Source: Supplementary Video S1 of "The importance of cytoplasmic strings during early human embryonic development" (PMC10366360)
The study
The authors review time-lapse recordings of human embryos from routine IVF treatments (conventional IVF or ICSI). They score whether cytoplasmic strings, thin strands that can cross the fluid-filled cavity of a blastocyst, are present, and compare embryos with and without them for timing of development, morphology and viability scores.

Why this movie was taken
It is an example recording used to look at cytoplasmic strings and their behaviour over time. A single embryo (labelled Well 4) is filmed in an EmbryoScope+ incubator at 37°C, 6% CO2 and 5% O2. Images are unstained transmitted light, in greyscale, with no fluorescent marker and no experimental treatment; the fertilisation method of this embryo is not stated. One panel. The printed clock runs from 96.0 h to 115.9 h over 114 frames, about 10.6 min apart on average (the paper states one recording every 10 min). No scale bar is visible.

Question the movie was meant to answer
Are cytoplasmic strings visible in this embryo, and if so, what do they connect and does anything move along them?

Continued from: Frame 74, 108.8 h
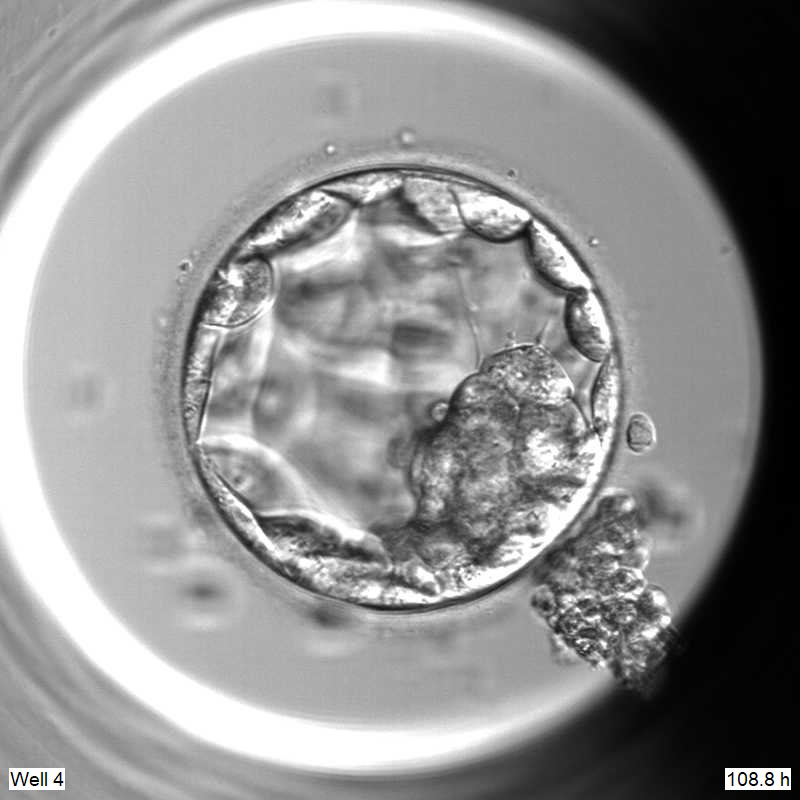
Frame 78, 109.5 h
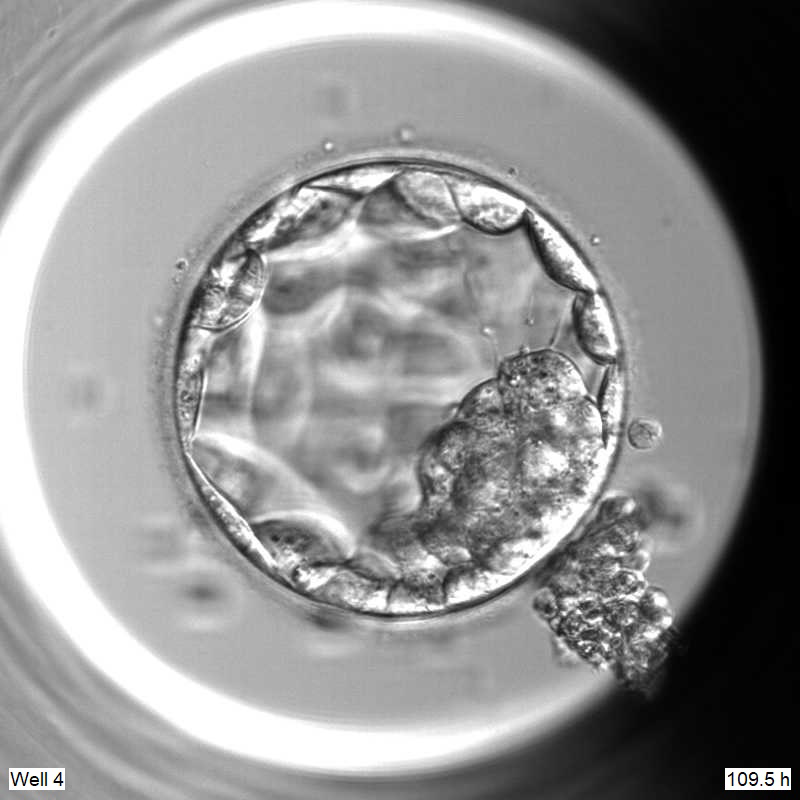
The strings hold as the blastocoel expands, and bodies on neighbouring strings now move in different directions. The embryo widens by roughly another 3%. On the left roof strand, the bead stays in place until 108.9 h, then creeps down and by 109.5 h has closed about 40% of its distance from the strand's foot, while the foot itself hardly shifts. Stretching a strand with a fixed thickening should tend to increase that distance, so a vesicle moving toward the mass is likelier, although tilt or hidden string length could mimic this. The strand's upper part now looks fainter and wavy, so it may be slackening or leaving focus.

On the middle strand, a body that sits just above the crown at 108.9 h stands clearly off it by 109.5 h, its gap rising from about 2% to 6% of the embryo's diameter. Either it has turned back toward the roof, or a second body has arrived. If it is the same one, traffic is not only inward. Another spike reaches toward a neighbouring trophectoderm cell by 109.5 h, which weakens the idea that such spikes are broken ends.

The free-face protrusion is lost by 109.5 h, absorbed or out of focus. The mass's pointed flank becomes smoother, perhaps after releasing its contact, though slight rotation is possible.

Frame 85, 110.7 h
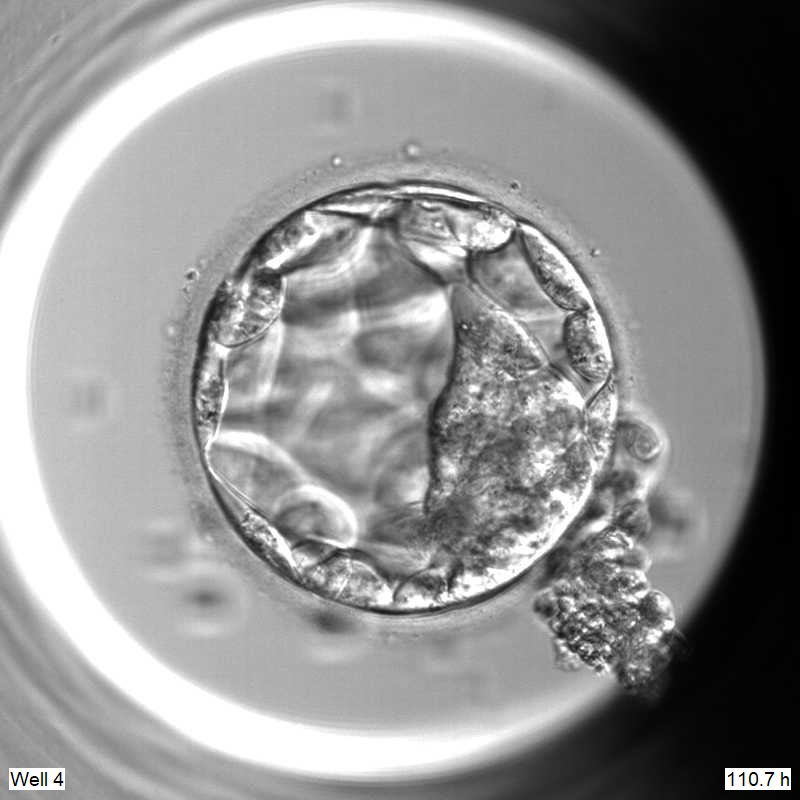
The inner cell mass is being drawn out along its strings toward the roof trophectoderm, cells or blebs begin to appear outside the zona beside it, and the embryo then partly deflates. The crown first rises, flattening between string feet that have become sharp corners by 110.0 h. It tapers to a cone tied to a roof cell by a thin stalk at 110.3 h, which thickens into a broad bridge by 110.7 h. The roof cell also extends toward it, so both ends appear to be under load. Actomyosin contraction in the strings or crown cells could supply the pull, although crawling along the strings, or tilt, could contribute.

A faint bulge at the zona's outer edge at 109.8 h is a large rounded lobe by 110.0 h, between the cumulus and a small body that was already there. Its sudden growth from the embryo's edge suggests trophectoderm herniating through a small gap, although no opening is visible and a swelling cumulus cell remains possible.

The embryo keeps widening until 110.3 h, then loses about 8% of its diameter by 110.7 h and its zona recoils thicker, so fluid has leaked. Elongation and the outside lobe both precede this, so shrinkage started neither, but may have helped complete the bridge.

The left strand's bead stays nearly still while the mass advances on it, so this narrowing gap is not transport. The middle strand's body lies farther from the crown by 110.3 h.

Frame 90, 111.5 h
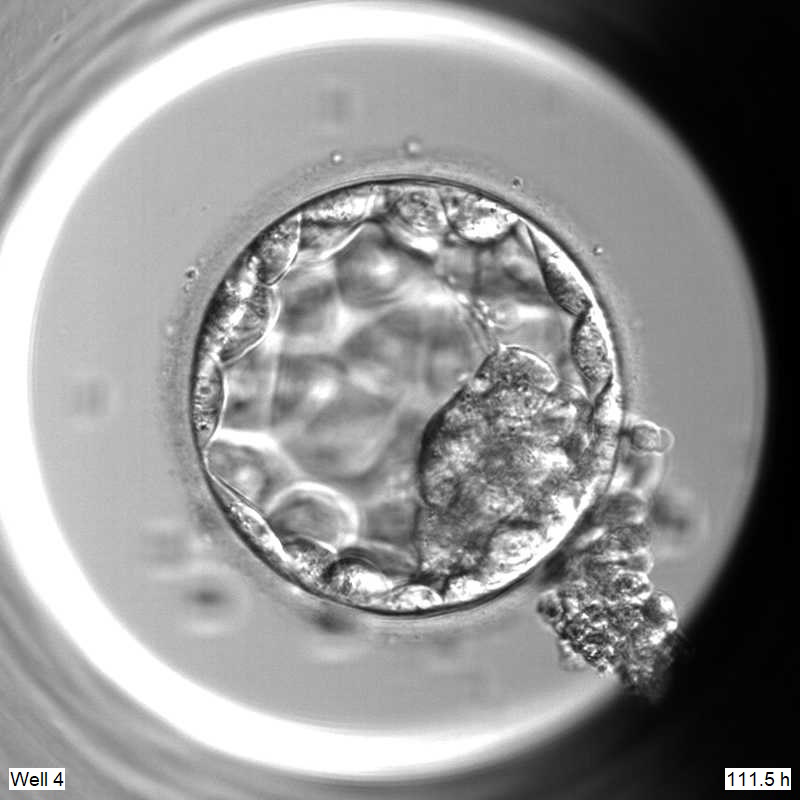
The inner cell mass is letting go of the roof trophectoderm, and the broad bridge between them is being drawn back out into strings. The bridge narrows to a stalk by 111.0 h. The crown then drops away, fastest by 111.2 h and more slowly afterwards, while thin strands stay stretched behind it. The roof cell keeps a point toward them until 111.4 h, then rounds by 111.5 h. This is the clearest support yet for strings arising from retained cell contacts.

The embryo goes on deflating until about 110.8–111.0 h, when it is roughly 10% narrower than at its peak, about a quarter of its volume. It then regains about 3% by 111.5 h, too little to explain the crown's retreat, although refilling starts as the crown lets go and may help part them. By the usual clinical cut-off of 50% volume loss this is a contraction, not a collapse (PMC6993169). A fast then slowing withdrawal suits relaxation of the contractile pull, with cortical tension rounding the cells. The mass regains lobes and a distinct crown cell, so its elongation was reversible.

By 111.5 h several small round bodies lie along strands converging on one crown corner. They could be vesicles, or beads of membrane and cytoplasm left as the bridge thinned; their direction of movement cannot yet be followed. The lobe outside the zona persists.

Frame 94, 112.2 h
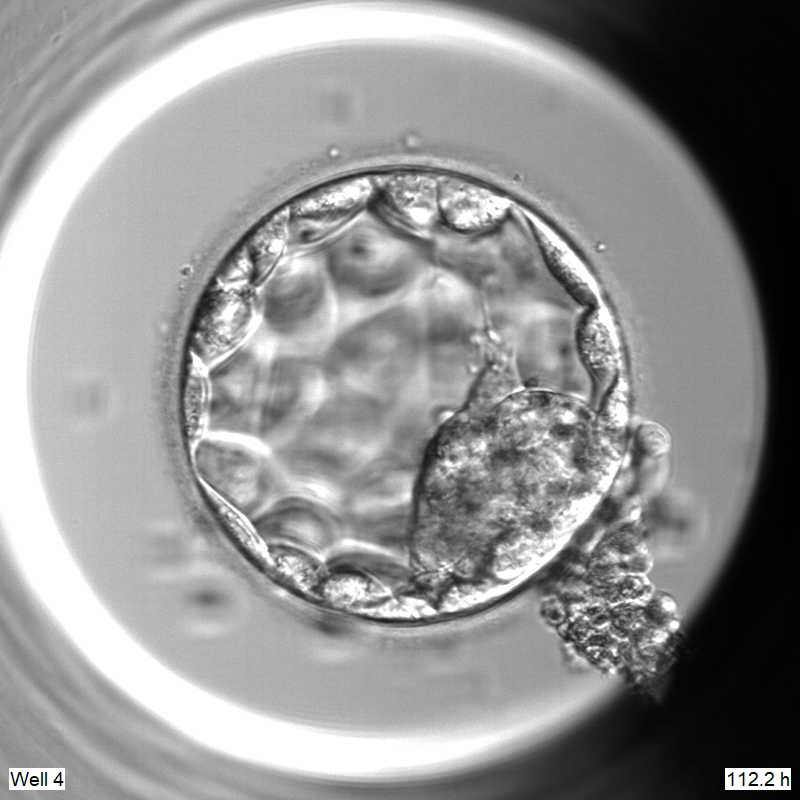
The inner cell mass is pulling away from the roof while one link to it holds, so its crown is drawn into a tether as the blastocoel refills. The embryo widens by about 4%, so that roughly two-thirds of its earlier loss of diameter is now regained. The rounded crown cell sharpens to a peak by 112.1 h. By 112.2 h the rest of the mass has sunk behind a smooth dome, leaving a narrow cone that continues as a thin strand toward the roof. Its tip barely moves while the dome recedes, as expected if an anchored string resists while cell adhesion and cortical tension compact the mass.

Small bodies stay well above the crown until 111.9 h, then some lie closer by 112.1 h and a cluster sits at the cone's tip by 112.2 h. With the tip nearly still, this favours transport toward the mass, although single bodies cannot be told apart in the cluster and collapsing membrane remnants or focus changes could mimic it. A small round body also emerges at the mass's left shoulder, perhaps a bleb or retracted string foot.

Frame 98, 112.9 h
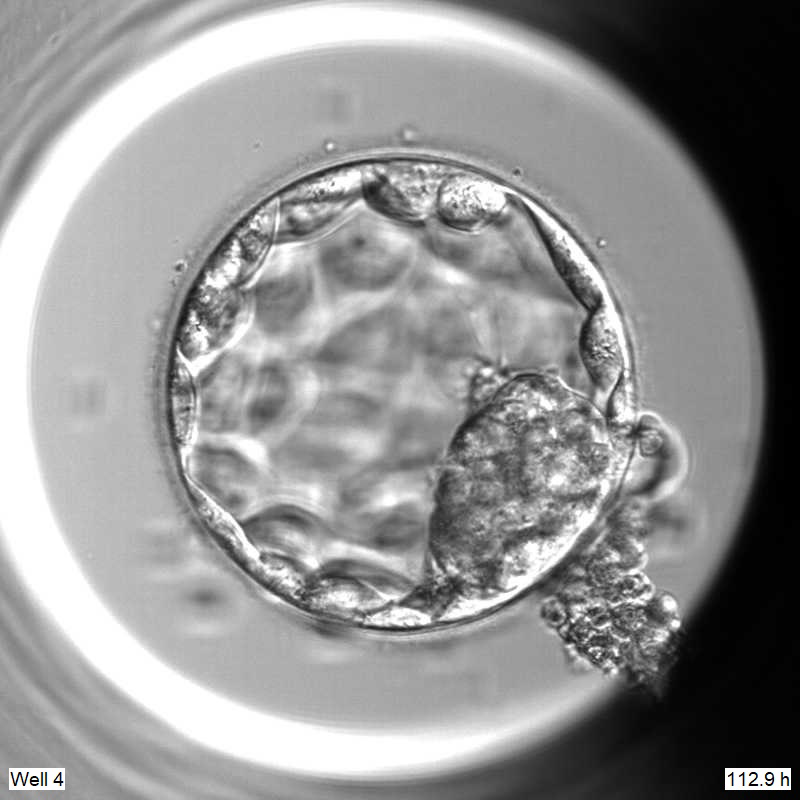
The inner cell mass is taking its drawn-out cone back in while several strings still hold its crown, and the cavity widens by about another 4%, returning to its size before deflation. The cone's single tip broadens into a blunt block by 112.4 h. By 112.8 h it is flat-topped and at least two strands reach it, so the apparent single tether was more than one string. By 112.9 h it has shrunk to a small knobbly cap as cortical tension and adhesion probably pull it in. A roof cell is drawn to a point at 112.8 h but round again by 112.9 h, suggesting brief tension then release.

Transport gains some support: a bead high on one strand at 112.4 h is lower at 112.6 h, though the crown also sinks, and by 112.8 h a similar body sits at the strand's foot while the crown barely moves. This fits a vesicle moving toward the mass, though its identity between images is assumed.

Outside the zona, the rounded lobe beside the cumulus enlarges as the embryo reaches its former size, as expected if trophectoderm is herniating under pressure; a swelling cumulus cell remains possible, since no zona opening is visible.

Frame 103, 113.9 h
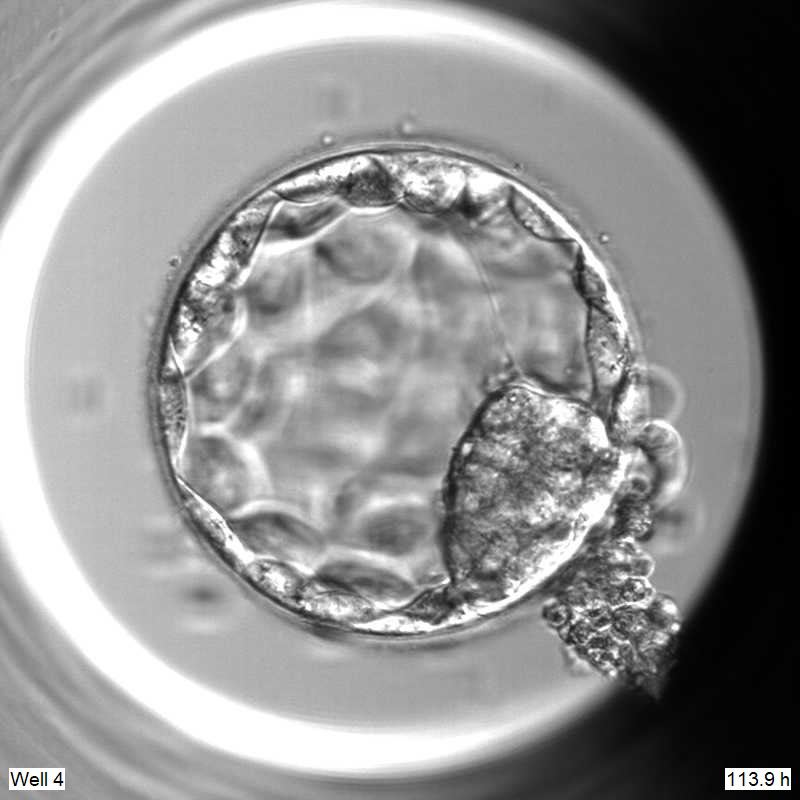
The blastocoel keeps filling while one string holds the inner cell mass's crown to the roof trophectoderm. The embryo widens by about another 3%, and its mass draws into a smoother dome, probably through cell adhesion and cortical tension. The faint strands give way by 113.4 h to a long, nearly straight string that stays traceable to 113.9 h, most likely one coming into focus, since it spans the cavity fully formed. The knobbly cap is drawn down into a small, blurred cluster at its foot.

Two or three beads sit at that foot at 113.4 h. Single beads lie part-way up, beside the string at 113.5 h and in line with it at 113.7 h, with little net movement, then are lost, so this interval adds vesicle-like cargo but not direction. A small rounded lobe dips from a roof cell at 113.7 h and is not distinct by 113.9 h, perhaps a bleb.

Outside the zona, the single lobe becomes several clear, rounded ones, and dark granular bodies the size of cells lie between them and the cumulus by 113.5–113.7 h. Trophectoderm herniating through a small gap is now more plausible than one swelling cumulus cell, though still no opening is visible.

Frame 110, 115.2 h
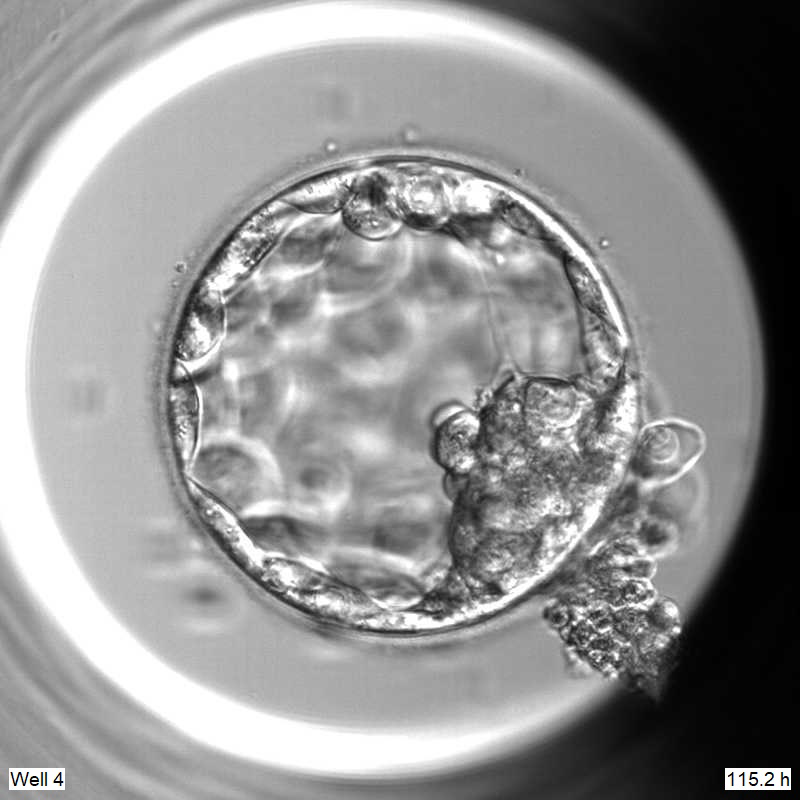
The blastocoel first reaches its largest size, then loses some fluid, and the inner cell mass abruptly loosens its surface while its strings hold. The embryo goes on widening slightly until about 114.2–114.4 h, then narrows by about 3% and its zona looks thicker, suggesting a modest leak. The mass keeps its smooth dome until 114.6 h, its free face roughens by 114.8–115.0 h, and by 115.2 h rounded lobes bulge into the cavity and individual cells become readable. The leak therefore begins before the loosening and may have contributed to it, but the order alone does not show cause. Cells probably rounded up as adhesion or shared cortical tension dropped. The granular lobe looks like a cell, whereas the clear cap beside it may be a bleb. A roof trophectoderm cell starts rounding inward by 114.6 h, probably as wall stretch eases, though preparation for division is possible.

The string stays traceable as its foot cluster changes into a sharp peak by 114.8 h, so it probably still bears tension. By 115.2 h two strands reach the crown, but bead direction remains unreadable.

Outside the zona, one large lobe now encloses a rounded body; herniation remains plausible, but unproven.

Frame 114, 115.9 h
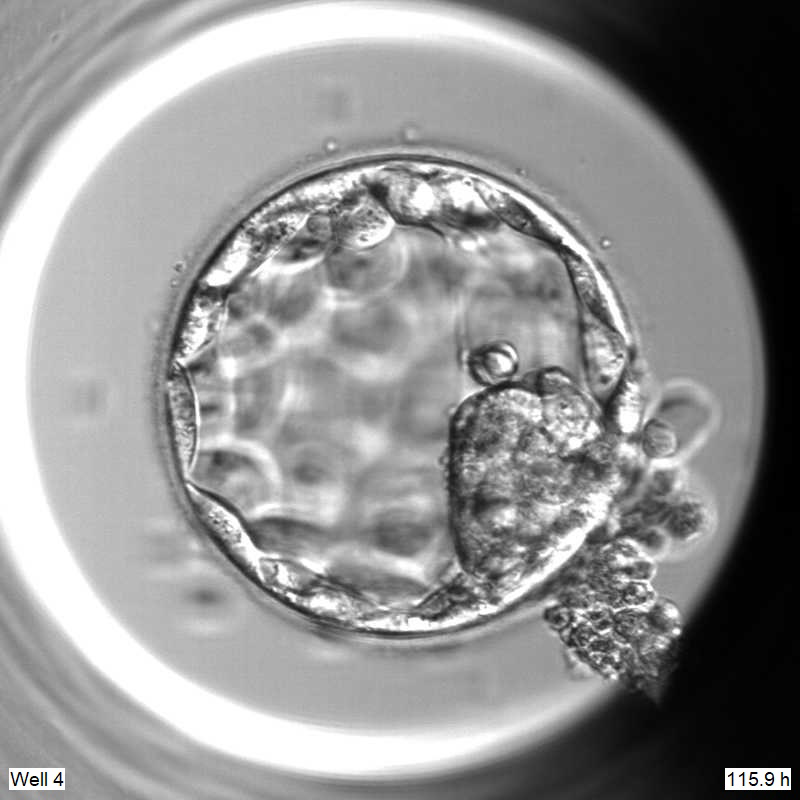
The inner cell mass recompacts within about ten minutes, so the loosening reported at 115.2 h was a brief shape change rather than lasting adhesion loss. By 115.4 h its lobed face is smooth and an elongated, clear protrusion projects from the shoulder. From 115.5 h a rounded body sits on the crown instead, probably a bleb or fragment squeezed out by cortical contraction, though its continuity with the protrusion is assumed. The crown beneath it divides into two rounded lobes, so crown cells are still readable.

The crown's sharp peak flattens by 115.4 h and its two strands are lost, suggesting released tension, breakage or defocus. A fine strand beside the body from 115.5 h could be a surviving string; no directional transport is evident. The embryo's diameter is steady, so renewed leakage is unlikely to drive these changes.

The roof cell stays rounded into the cavity and does not visibly divide, so neither renewed stretch nor division has changed it yet. Outside the zona, clear lobes reshape and the granular bodies spread beside the mass, where the zona's edge becomes hard to follow, strengthening the case for herniating living cells, though no opening is resolved.

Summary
The embryo turned from a compacted morula into an expanded blastocyst. Outer cells formed a sealed, probably ion-pumping trophectoderm. Fluid opened separate pockets between cells by 97.4 h, and one dominant blastocoel was present by about 101–102.5 h. As the cavity widened, contacts parted and the central cells gathered into a compact probable inner cell mass. Fine contacts stretched across the gap by 105.3 h, and convincing strings joined the mass to the roof trophectoderm by 106.7–107.0 h. Retained contacts are therefore the likeliest source of at least some strings.

The mass stretched toward the roof from 109.5 to 110.7 h, then withdrew by 111.5 h, leaving strands behind. A lobe appeared outside the zona beside the mass by 110.0 h. After 110.3 h the embryo lost about 10% of its diameter, roughly a quarter of its volume, and had recovered by about 112.9 h. It lost about 3% again from 114.4–114.6 h and ended roughly 40% wider than at 96.0 h, inside a much thinner zona. At 115.2 h the mass briefly loosened, then recompacted, with a rounded body on its crown from 115.5 h.

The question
The movie answers the question largely. Strings are clearly visible: the frame at 108.1 h shows fine strands at the mass's crown, and at 112.2 h a strand continues from a drawn-out cone. They connect the probable inner cell mass with the roof trophectoderm. Their upper ends often leave focus, so the exact partner cell is not always certain.

Small vesicle-like bodies lie on or beside them, and some move. The best case is at 108.1–108.8 h, when one body on the middle strand nears the mass in every image, its gap falling from about 12% to 2% of the embryo's diameter while the crown stays still. A bead on the left strand also nears its foot at 108.9–109.5 h, and bodies approach the crown at 111.9–112.2 h and 112.4–112.8 h. A body on the middle strand stands farther from the crown by 109.5–110.3 h, so movement may not be only inward. Identity between 10-minute images is assumed, some bodies stay put, and the mass sometimes moves too, so the mechanism is unproven. By 115.9 h only a fine possible strand remains.

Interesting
First, the mass reversibly stretched toward the roof (109.5–111.5 h). Strings or crown cells may carry actomyosin tension that helps position the mass, but a lobe also emerged outside the zona beside the mass meanwhile, and in mouse embryos hatching near the inner cell mass is thought to stretch it (PMC5383253). The shape change is clear; the force source is a guess. Faster three-dimensional imaging with live actin or myosin labels, plus laser cutting of a string, would test whether the mass recoils.

Second, the mass loosened and recompacted within about an hour, then bore a rounded body (114.8–115.9 h). It may have expelled a bleb, fragment or dying cell. The loosening followed the start of the second leak. I am moderately sure of the shape change, but unsure of the body's origin. Membrane, DNA and cell-death labels would separate these.

Third, a rounded lobe appears outside the zona beside the inner cell mass between 109.8 and 110.0 h, before the first deflation. It enlarges as the embryo refills, and by 113.7 h several lobes and granular, cell-like bodies lie there. Trophectoderm may be herniating through a small gap, although swelling cumulus cells could contribute. I am moderately confident in herniation. Focal stacks, zona staining, trophectoderm markers such as CDX2 or GATA3, and records of any zona opening would test it.

